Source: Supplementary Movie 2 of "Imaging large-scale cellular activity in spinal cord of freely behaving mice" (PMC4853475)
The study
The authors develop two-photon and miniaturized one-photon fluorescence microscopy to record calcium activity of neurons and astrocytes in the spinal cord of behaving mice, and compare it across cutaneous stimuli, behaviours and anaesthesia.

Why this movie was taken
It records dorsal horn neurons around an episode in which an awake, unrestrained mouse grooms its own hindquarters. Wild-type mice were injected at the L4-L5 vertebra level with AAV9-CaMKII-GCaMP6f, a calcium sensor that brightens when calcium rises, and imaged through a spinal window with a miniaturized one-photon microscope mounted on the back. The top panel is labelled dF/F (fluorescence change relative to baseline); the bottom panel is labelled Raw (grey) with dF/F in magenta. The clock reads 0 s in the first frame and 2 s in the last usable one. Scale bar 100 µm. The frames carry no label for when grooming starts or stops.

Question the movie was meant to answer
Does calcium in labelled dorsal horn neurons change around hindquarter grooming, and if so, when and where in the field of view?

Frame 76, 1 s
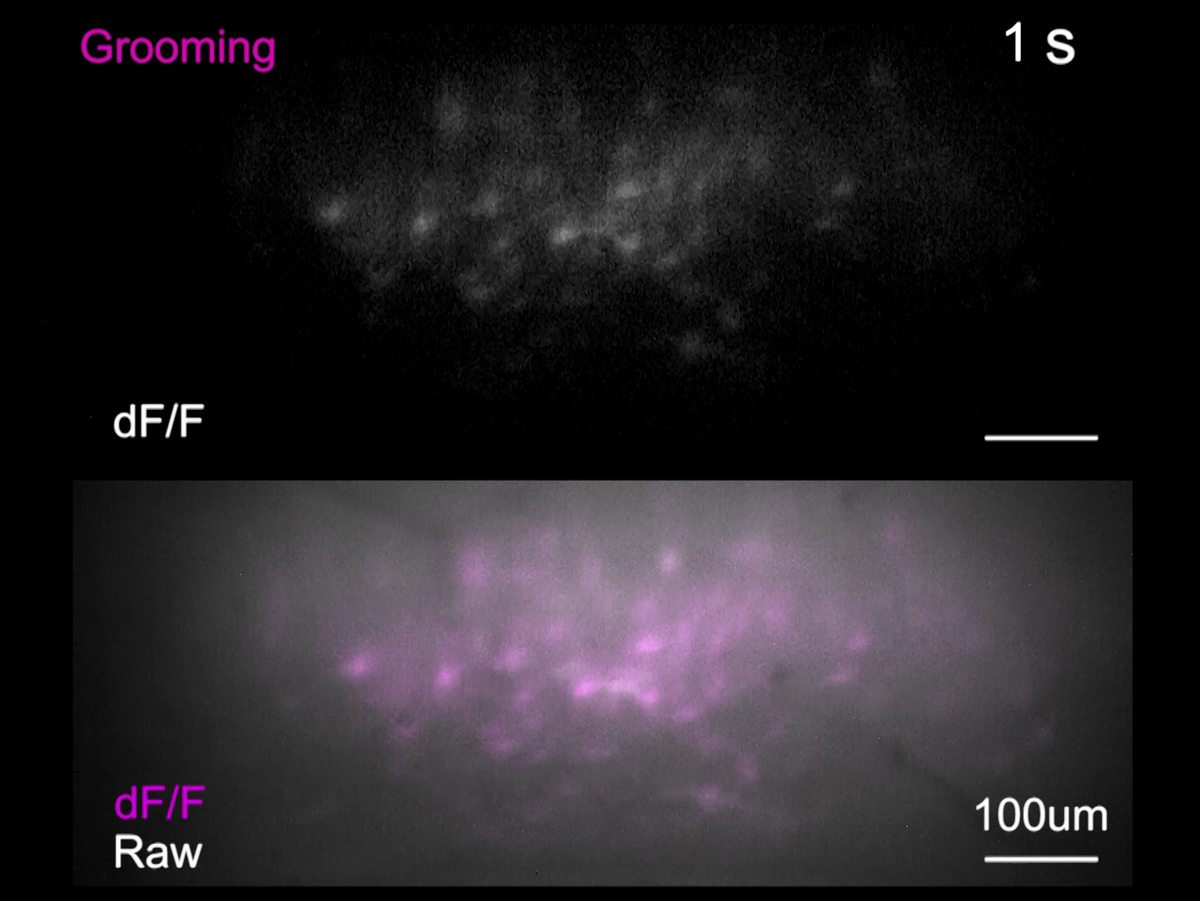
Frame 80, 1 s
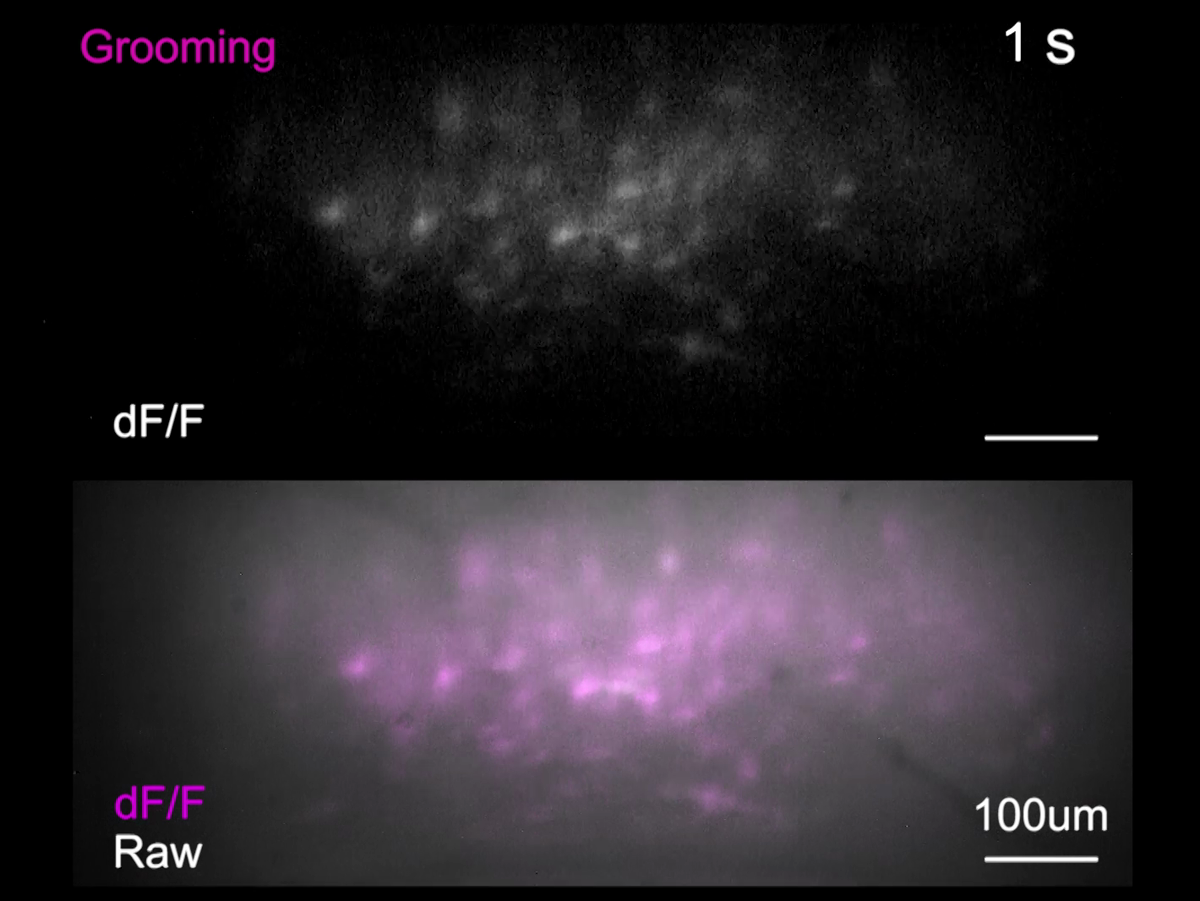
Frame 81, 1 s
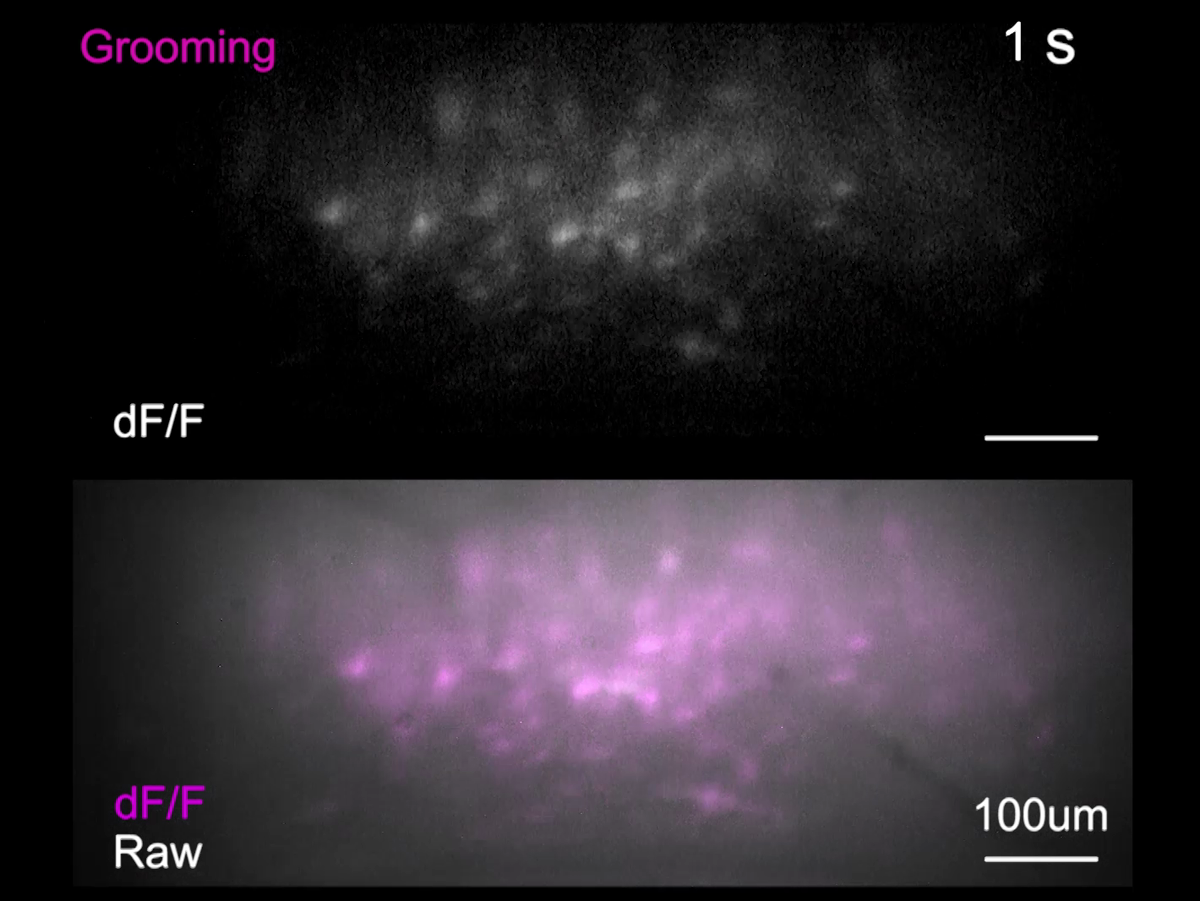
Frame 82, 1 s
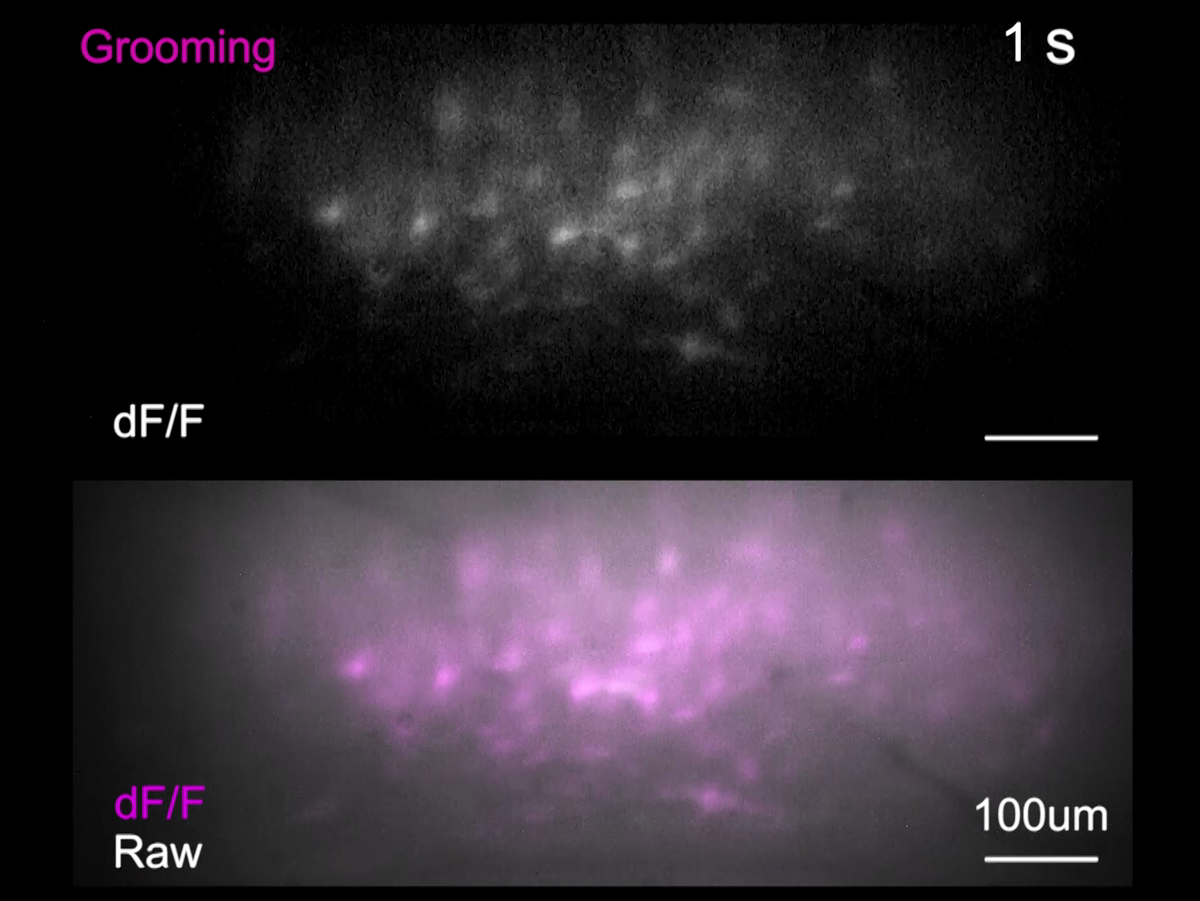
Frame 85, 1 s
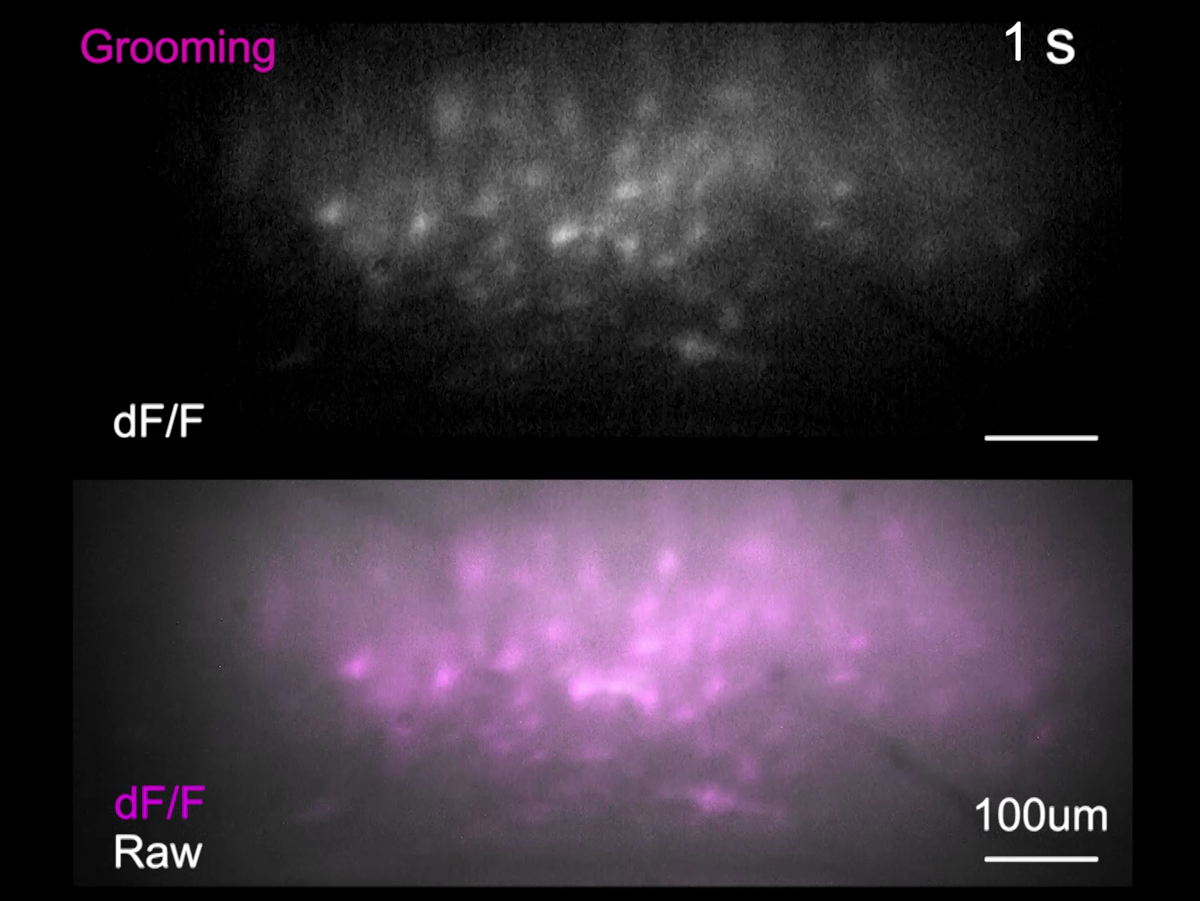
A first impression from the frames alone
A near-synchronous field-wide surge follows a selective first phase. The first phase is selective and its raw signal nearly levels off. The raw field then steps up by about 4% per frame near 1.3 s, with somata, haze and margins rising together. So uniform a gain differs from the graded first phase. Inference: a volley in labelled neuropil, such as presynaptic and dendritic calcium from broad skin contact or a descending or proprioceptive burst. Alternatives are a posture-driven focus change or a change in illumination. Stable vessel contrast argues against a large defocus but does not exclude a small one.

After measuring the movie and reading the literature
Whole spinal view brightens suddenly during grooming
In the one grooming bout filmed, the whole imaged patch of mouse spinal cord brightened by about 13% within a tenth of a second, but this was the second of two field-wide rises, and the movie cannot tell diffuse nerve-cell calcium from a movement-linked change in light.

No available test separates calcium from optics here: there is no calcium-insensitive channel, no focus or illumination series and no second grooming bout. What follows is one event in one mouse.

While the mouse grooms its hindquarters, the dorsal horn view brightens in two rises. The second is real. In the raw layer the field mean climbs 4.0, 4.2 and 2.2% in three successive video frames (80-82), then another 2%, against baseline noise of 0.29%. All five regions measured step up, including the dim left margin where no dF/F is displayed.

The contrast drawn with a 'selective' first phase does not hold. The same five regions had risen 11-22% by frame 63, with steps of 2-3% per frame. The top panel hides this by showing nothing over a margin that rose 23%. Conversely, the uniformity of the second step may be overstated. The magenta layer is 0.70 times the top panel; if alpha-blended, it dims green where cells are most active. Corrected for that, the step is graded and resembles the first (r=0.61 instead of -0.14). The blending rule was not established, and a noise test did not support it.

For calcium: the decay as the grooming label ends (frame 99), the slower widespread rise in the anaesthetized pinch movie (centre +44%, margin +22%), and a smaller soma-specific share during the step than before it (15% versus 48%), though the top panel lags.

For optics: a single gain of 1.12 explains 85% of the variance, structural contrast grows with brightness, and a residual sideways shift of about 1 px accompanies the step and relaxes with a 4% dip; a similar shift accompanies the first rise. The pinch movie has no comparable step (largest three-frame rise 4%), and the field ends 4% below baseline. Large defocus is unlikely, since fine contrast is unchanged.

I put mainly diffuse calcium at 50% and an optical majority at 40%. Skin, descending and proprioceptive sources are untested.

The paper reports that grooming recruits many cells, and Figure 4f shows the diffuse signal, but its traces are too compressed to show this step. Widespread bulk dorsal horn GCaMP rises are already described in awake mice (PMC10245895), as are fast mixed backgrounds in one-photon imaging (PMC5871355). What is left as new is the timing and speed of one rise in one bout.

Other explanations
1. Movement-linked change in illumination or light collection supplies at least half the step (about 40%). For: gain-only fit R2 0.85; contrast scales with brightness; larger at the right edge; the registered image shifts in x from -0.28 px (f78) to +1.1 px (about 0.9 um, f85) and back to about 0 by f91, while raw falls about 4% over f86-91; a similar excursion, to +2 px near f55-56, accompanies the first rise. Against: x wanders +/-0.75 px earlier without such brightening; shift speed correlates only modestly with brightness change (r=0.36); an anaesthetized animal also brightens field-wide. Seen: coincidence. Untested: cause.
2. Large defocus (about 5%). Against: fine/coarse contrast is unchanged, whereas an artificial 2-px blur lowers fine contrast from 5.13 to 4.50. A small focus shift is not excluded and would belong under rival 1.
3. Display or codec artefact as the whole cause (about 5%). Against: the margin without overlay steps too. The overlay can still distort how uniform the step looks.
4. Skin, descending or proprioceptive volley: alternative sources of calcium under the main explanation; none is tested here.

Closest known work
Nearest: PMC10245895 (opened, passages). In awake mice tail pinch gives a large rise in dorsal horn bulk GCaMP6s fluorescence coincident with increased locomotion, and widespread rises can occur with minimal locomotion. Same: widespread bulk dorsal horn signal in widefield imaging. Differs: evoked, GCaMP6s, no sub-0.1-s grooming step in the passages read. Left as new: only the timing and speed of one second rise within one grooming bout.
PMC5871355 (opened, passages): one-photon microendoscopy carries large, fast background from out-of-focus fluorescence, neuropil, vessels and focus drift. Same ambiguity; brain, not cord.
PMC10030868 (opened, passages): later spinal microscopes with background subtraction; no grooming match in the text searched.
PMC12206439 (opened, passages): coordinated population events in superficial dorsal horn; electrical recording in slices.
PMC4853475: source.

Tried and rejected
An early panel alignment was 70 px off, so the top-panel comparisons in checks are discarded and redone in checks. Fixing the blend from noise correlations failed: the negative correlation expected from alpha blending did not appear, which counts weakly against the overlay correction, and local/broad slopes did not agree at any blend strength. Large defocus was rejected with a blur control; the registration control recovered a 2-px shift as 1.85 px. Panel border: no change beyond 1 px.

